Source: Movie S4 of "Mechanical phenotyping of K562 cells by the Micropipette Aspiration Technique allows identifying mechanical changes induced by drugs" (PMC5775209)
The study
The authors hold single suspended human K562 erythroleukemia cells at the mouth of a glass micropipette, apply a sudden suction step, and follow the part of the cell drawn into the pipette (the protrusion) over time. They compare untreated cells with cells incubated for 6 to 48 h in OTC, a veterinary oxytetracycline formulation that they had earlier reported to be toxic to these cells.

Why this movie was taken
It is one of several example movies of individual cells under suction. This cell had been exposed to OTC for 12 h. Images are differential interference contrast (DIC) with no fluorescent marker, in a single panel, taken with a 20x or 40x objective at one frame per second; playback is accelerated. Pipettes in the study had internal diameters of about 5–10 µm and were coated to prevent sticking. The text says the same pressure step was used throughout (30 Pa in the other movies), but this caption gives no value. No clock or scale bar is visible in the frames checked.

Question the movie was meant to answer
How does the position of the protrusion inside the pipette change over time under suction in a cell treated with OTC for 12 h?

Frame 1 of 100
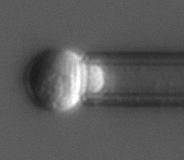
This is a single K562 cell, a human erythroleukemia cell that grows in suspension and so rounds up under the tension of its actomyosin cortex, the thin contractile actin layer beneath the plasma membrane. Membrane folds provide spare surface, while the cytoplasm and nucleus add viscous and elastic resistance. Suction pulls on the patch of cell surface across the pipette mouth. In other aspirated cells, the cortex first stretches elastically, then creeps as actin crosslinks and filaments turn over; myosin can also pull back, and membrane can detach from cortex as a bleb. Tip position over time therefore reports the balance between suction and these resisting forces. Twelve hours of OTC could shift that balance, but how is a guess: in K562 cells, pure OTC lowered glycolysis while hardly changing mitochondrial respiration or membrane potential (PMC7344399), so a simple mitochondrial failure is not the obvious route, although the veterinary formulation may act differently.

The cell is already sealed at the mouth and has yielded locally: a smooth, rounded protrusion reaches into the bore by a little over half the bore's width, while the body outside, about twice as wide as the bore, stays round. The body is thus still holding its shape under tension. The cell's dark and bright halves are DIC shading, and neither nucleus nor cortex can be distinguished. One frame cannot show whether the tip is advancing, stalled or retracting.

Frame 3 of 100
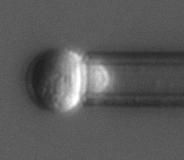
The cell is yielding to the suction. Its protrusion advances by roughly a fifth of the bore's width over about two seconds (perhaps 1–2 µm, given the study's pipettes), in two similar steps, so the earlier uncertainty is settled: the tip is moving inward. The cap also rounds toward a hemisphere, as expected when pressure pulls a tensed surface down a tube.

The far pole of the body draws slightly toward the pipette while the contact at the mouth stays put, so the body is probably supplying cytoplasm to the protrusion, with membrane coming from surface folds. In other aspirated cells, the elastic jump usually takes less than a few seconds and gives way to slower creep; with no slowing yet, this advance could be the end of the first or the start of the second. The protrusion looks grainy inside, which weakly favours cytoplasm being drawn in over a clear bleb, but DIC cannot show whether cortex still lines the tip.

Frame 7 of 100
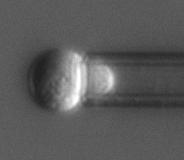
The cell is still yielding, but clearly more slowly, which suggests it is passing from the fast early stretch into creep. The tip advances about a seventh of the bore's width over four seconds, less than the fifth it gained in the previous two, with the last steps smaller than the first. Its average rate is thus down to roughly two fifths. The slowdown probably means that the cortex's elastic part has taken up much of the load, leaving further advance to crosslink turnover and viscous cytoplasm; a few one-second steps cannot separate these.

The protrusion is now about as long as the bore is wide and keeps a rounded cap on a short cylinder. Once a cap is hemispherical, further lengthening no longer raises its curvature, so constant surface tension alone would not stop it; a stop would need elasticity or active contraction. The far pole again draws inward while the body stays round, supporting cytoplasm transfer. The steady, grainy advance, without a sudden jump, also argues against abrupt blebbing.

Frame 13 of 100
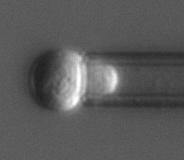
The cell has settled into slow creep: its cortex and cytoplasm are still giving way, but at about half the previous rate. The tip gains only a little over a tenth of the bore's width in six seconds, in small, fairly even steps without a stall or retraction. This supports the earlier reading that the fast stretch was ending. A material that only stored elastic load would stop, so something must be relaxing under tension, probably actin crosslinks letting go and filaments turning over, with cytoplasmic viscosity setting part of the pace.

The protrusion lengthens mainly behind its cap: a more even cylinder now trails the curved front, as DIC would show where the surface runs parallel to the wall. Granules in the body shift slightly toward the mouth and the far pole draws in by a few hundredths of the bore's width, so the body is probably still feeding cytoplasm into the protrusion. Nothing yet shows myosin pulling back, and this single cell cannot reveal whether OTC altered the creep.

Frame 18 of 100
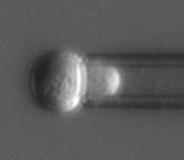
The cell keeps creeping into the pipette at roughly three quarters of the last interval's rate, so its cortex and cytoplasm are still relaxing under load. The tip gains somewhat under a tenth of the bore's width in five seconds, with no retraction. A steady rate would suggest viscous flow, whereas a gradually falling one would suit a network whose bonds release over many timescales; the continued fall leans toward the second, though five seconds are too few to settle it.

The cap's bright zone widens as its front advances, while its rear edge barely moves. This differs from the earlier lengthening behind the cap: the curved front itself may be stretching or receiving cytoplasm, though a slight focus change could also broaden it.

Granules in the body shift slightly toward the mouth and the far pole follows weakly, consistent with slow cytoplasm transfer, but a brief jolt moves the pipette and cell together sideways, so part of this could be body movement or rotation.

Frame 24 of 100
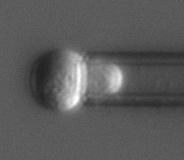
The cell is still creeping into the pipette, but a little more slowly, so its cortex and cytoplasm continue to relax without having reached a balance with the suction. The tip gains slightly under a tenth of the bore's width in six seconds, somewhat more in the first half, and never pulls back. The slowing favours a network releasing its bonds over many timescales over simple steady flow.

A dark granule in the body keeps its distance from the mouth, which weakens my earlier use of granule shifts as evidence for cytoplasm transfer. Little visible motion is expected anyway: filling this short extra length from a body twice as wide would shift the far pole by only about a hundredth of the bore's width. The cap's shaded zone now moves forward as a whole, its rear edge following at more than half the speed of its front, so the protrusion is again lengthening behind its cap as well as within it.

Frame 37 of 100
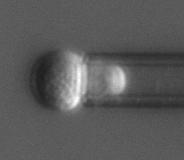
The cell is still creeping into the pipette, but at little more than half the previous rate, so its cortex and cytoplasm relax ever more slowly under the suction. The tip gains roughly a tenth of the bore's width over thirteen seconds, in small steps with no clear stall or retraction. This strengthens the case against steady viscous flow: the advance has shrunk roughly in step with elapsed time, as in the weak power-law creep of many other cells, where easily released bonds give way first and stronger ones later. A viscoelastic solid nearing an elastic plateau would look similar so far.

The body's outline and far pole barely change, while its granules shift and blur. The granules could be moving with the cytoplasm, or the cell could be rotating slightly, so they do not track inflow. The protrusion keeps its smooth, rounded cap, giving no sign of a new bleb or of myosin winning against the suction.

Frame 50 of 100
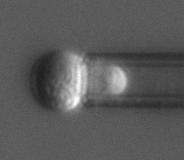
The cell has stopped yielding: its cortex and cytoplasm now balance the suction. Over thirteen seconds the tip gains only about four hundredths of the bore's width relative to the mouth, a third of the previous advance over the same time, and almost all of it comes in the first four or five seconds; after that the tip holds its position. Creep slowing in step with elapsed time would have carried it more than twice as far, so my earlier lean toward simple power-law creep weakens. A viscoelastic solid reaching its elastic plateau would stop like this, but so would a cortex that thickens or contracts harder in response to the load.

The cap looks rounder, its centre leading its sides, so tension in its surface may be balancing more of the suction through curvature, although changed DIC shading could contribute. The body's granules keep rearranging while its outline and far pole hold, so the interior remains mobile without visible further inflow. The tip does not retract, so net myosin pull-back is not yet evident.

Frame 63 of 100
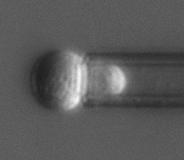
The cell is pulling back slightly: after a second or two at rest, its tip withdraws steadily for about ten seconds, losing roughly four hundredths of the bore's width, and then stops. The loss is small but gradual, and the centre and both shoulders of the cap withdraw while the contact at the mouth stays put, so it is probably a real shortening, although a change in the cap's shading could distort its exact size.

Neither passive power-law creep nor an elastic plateau reverses under constant suction, so something must be added: myosin tightening the cortex, actin thickening it, or a small fall in suction. A larger slow retreat occurs in another OTC-treated cell of this study under constant suction, and blocking myosin with blebbistatin turned such oscillations into continuous growth, which makes active contraction plausible here but does not show it. The far pole does not bulge outward, but so little returned cytoplasm would hardly move it. Granules still rearrange in the body, so the interior stays mobile, or the cell is rotating, while its outline holds.

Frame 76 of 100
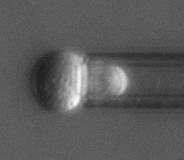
The cell is yielding again: after its small retreat the tip rests for about five seconds, then creeps forward steadily, ending roughly five hundredths of the bore's width deeper while the contact at the mouth stays put. This recovers the retreat and leaves the tip only about a hundredth beyond its frame 50 position.

A full turn from advance through rest and withdrawal to advance within half a minute means the balance between cell and suction has shifted twice. A passive material under constant load would not do this, so cortical contraction that builds and then relaxes is a natural candidate; a small fall and rise in suction would look the same, as no pressure is recorded.

The cap stays smooth and rounded, with no sign of a bleb. Granules, including a dark one now distinct near the mouth, keep rearranging while the body holds its outline.

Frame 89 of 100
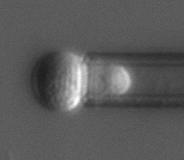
The cell is yielding faster again, so its resistance has weakened relative to the suction. The tip gains a little over a tenth of the bore's width in thirteen seconds, about twice the previous advance, and its rate nearly doubles within the interval while the contact at the mouth holds. Neither an elastic plateau nor passive creep that only slows speeds up under constant suction.

The cortex could be softening as strained crosslinks fail and shift load onto their neighbours; protein gels under constant stress show slowing creep, then a minimum rate, then acceleration as the network fractures (PMC10933735). Falling myosin tension or a small rise in suction would look the same, and the earlier withdrawal fits changing contraction better than damage alone. An OTC effect cannot be judged from one cell.

The whole cap moves forward, away from a faint dark band that has sat at the same place in the bore since about frame 24. Because the band predates the renewed advance, it is not cortex newly left behind by detaching membrane; fixed organelles or DIC shading are likelier. The gradual advance and smooth cap do not suggest a sudden bleb. The far pole, still since about frame 37, draws in again slightly, so the body is supplying the new length.

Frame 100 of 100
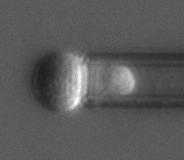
The cell keeps yielding at the faster pace it had reached: its tip advances roughly 0.14 of the bore's width in eleven seconds without a pause, against a little over a tenth in the previous thirteen. The acceleration itself has ended, for the rate peaks midway and falls by about a third in the last four seconds. The contact at the mouth holds and the far pole keeps drawing in slightly, so this is real lengthening fed by the body. A cortex failing outright should keep speeding up, so the levelling favours a temporary drop in resistance, perhaps relaxing myosin tension or local crosslink loss, though rising suction remains possible and four seconds are few.

The dark band behind the cap stays fixed relative to the mouth while the front moves away, as it has since long before this advance, so it is weak evidence for a bleb. In another OTC-treated cell of the study, rapid forward steps attributed to blebbing move several times faster and leave a distinct grainy arc behind a clear new cap; neither is seen here. The cap turns lopsided, with one shoulder lagging, suggesting uneven yielding.

Overall, this cell stretches quickly, creeps ever more slowly, halts and withdraws slightly, and then advances again, with no final plateau before the movie ends. Whether OTC causes this needs many treated and untreated cells.

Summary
A K562 cell resists suction with its contractile actin cortex, its viscous cytoplasm and the tension of its surface, while membrane folds probably supply the area needed to lengthen. At one frame per second, the protrusion starts about 0.6 bore widths long in frame 1. It advances fast for the first few seconds, reaching about 1.1 by frame 13 (12 s), as expected when the cortex stretches and then starts to relax. Creep then slows to about 1.4 by frame 37 (36 s), like a weak power law. The tip stops by about frame 42, rests, and withdraws by about 0.04 bore widths over frames 52–62, so the cell for a time slightly outpulls the suction. It moves forward again from about frame 69, speeds up until about frame 90, then keeps a roughly steady pace that eases in the last few seconds, ending near 1.7 at 99 s with a lopsided cap. The body stays round; its far pole draws in mostly during the first 12 s, stays still during the halt and moves in slightly again during the second advance, consistent with cytoplasm feeding the protrusion.

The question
The protrusion moves inward in three stages: a decelerating advance (frames 1 to about 42), a stationary phase with a slight withdrawal (about 42–68) and a new advance that first accelerates and then levels off (about 69–100). It lengthens about 2.7-fold without a final plateau. The movie answers this clearly for one cell in relative terms; frames 1, 13, 37, 50, 63 and 100 show the stages. The answer is partial in physical terms: there is no scale bar, the pressure is not given and the start of suction is not captured. An untreated cell in the study's first movie creeps on for a similar time without halt or withdrawal, but one cell of each kind cannot show that OTC shaped this time course; that needs many treated and untreated cells.

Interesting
First, the advance halts, reverses slightly and restarts (frames 42–76). Passive creep cannot reverse, so waxing and waning myosin tension, actin reinforcement, or drifting suction must be involved. I am confident in the halt and the restart, fairly confident in the small withdrawal, and not in the cause. In other OTC-treated cells of this study, larger oscillations became continuous growth with blebbistatin. Recording pressure alongside LifeAct and myosin reporters, with and without blebbistatin, would test whether this weaker reversal is the same process.

Second, a faint dark band behind the cap appears by about frame 24 and stays fixed through halt, withdrawal and new advance. It could be organelles, old cortex or DIC shading; since it predates the restart and the advance is slow, a bleb is not favoured. My confidence is low. Dual membrane and actin labels would show whether the cap lacks cortex.

Third, the body stays round while supplying a longer protrusion. Assuming constant volume, my rough geometry suggests total surface grows by about a tenth, whereas lipid bilayers typically stretch only a few percent before rupture. Unfolding membrane reserves is therefore likely; my confidence is moderate, given the blurred edges. Membrane-tension probes and electron microscopy of surface folds, compared with and without OTC, could test it.

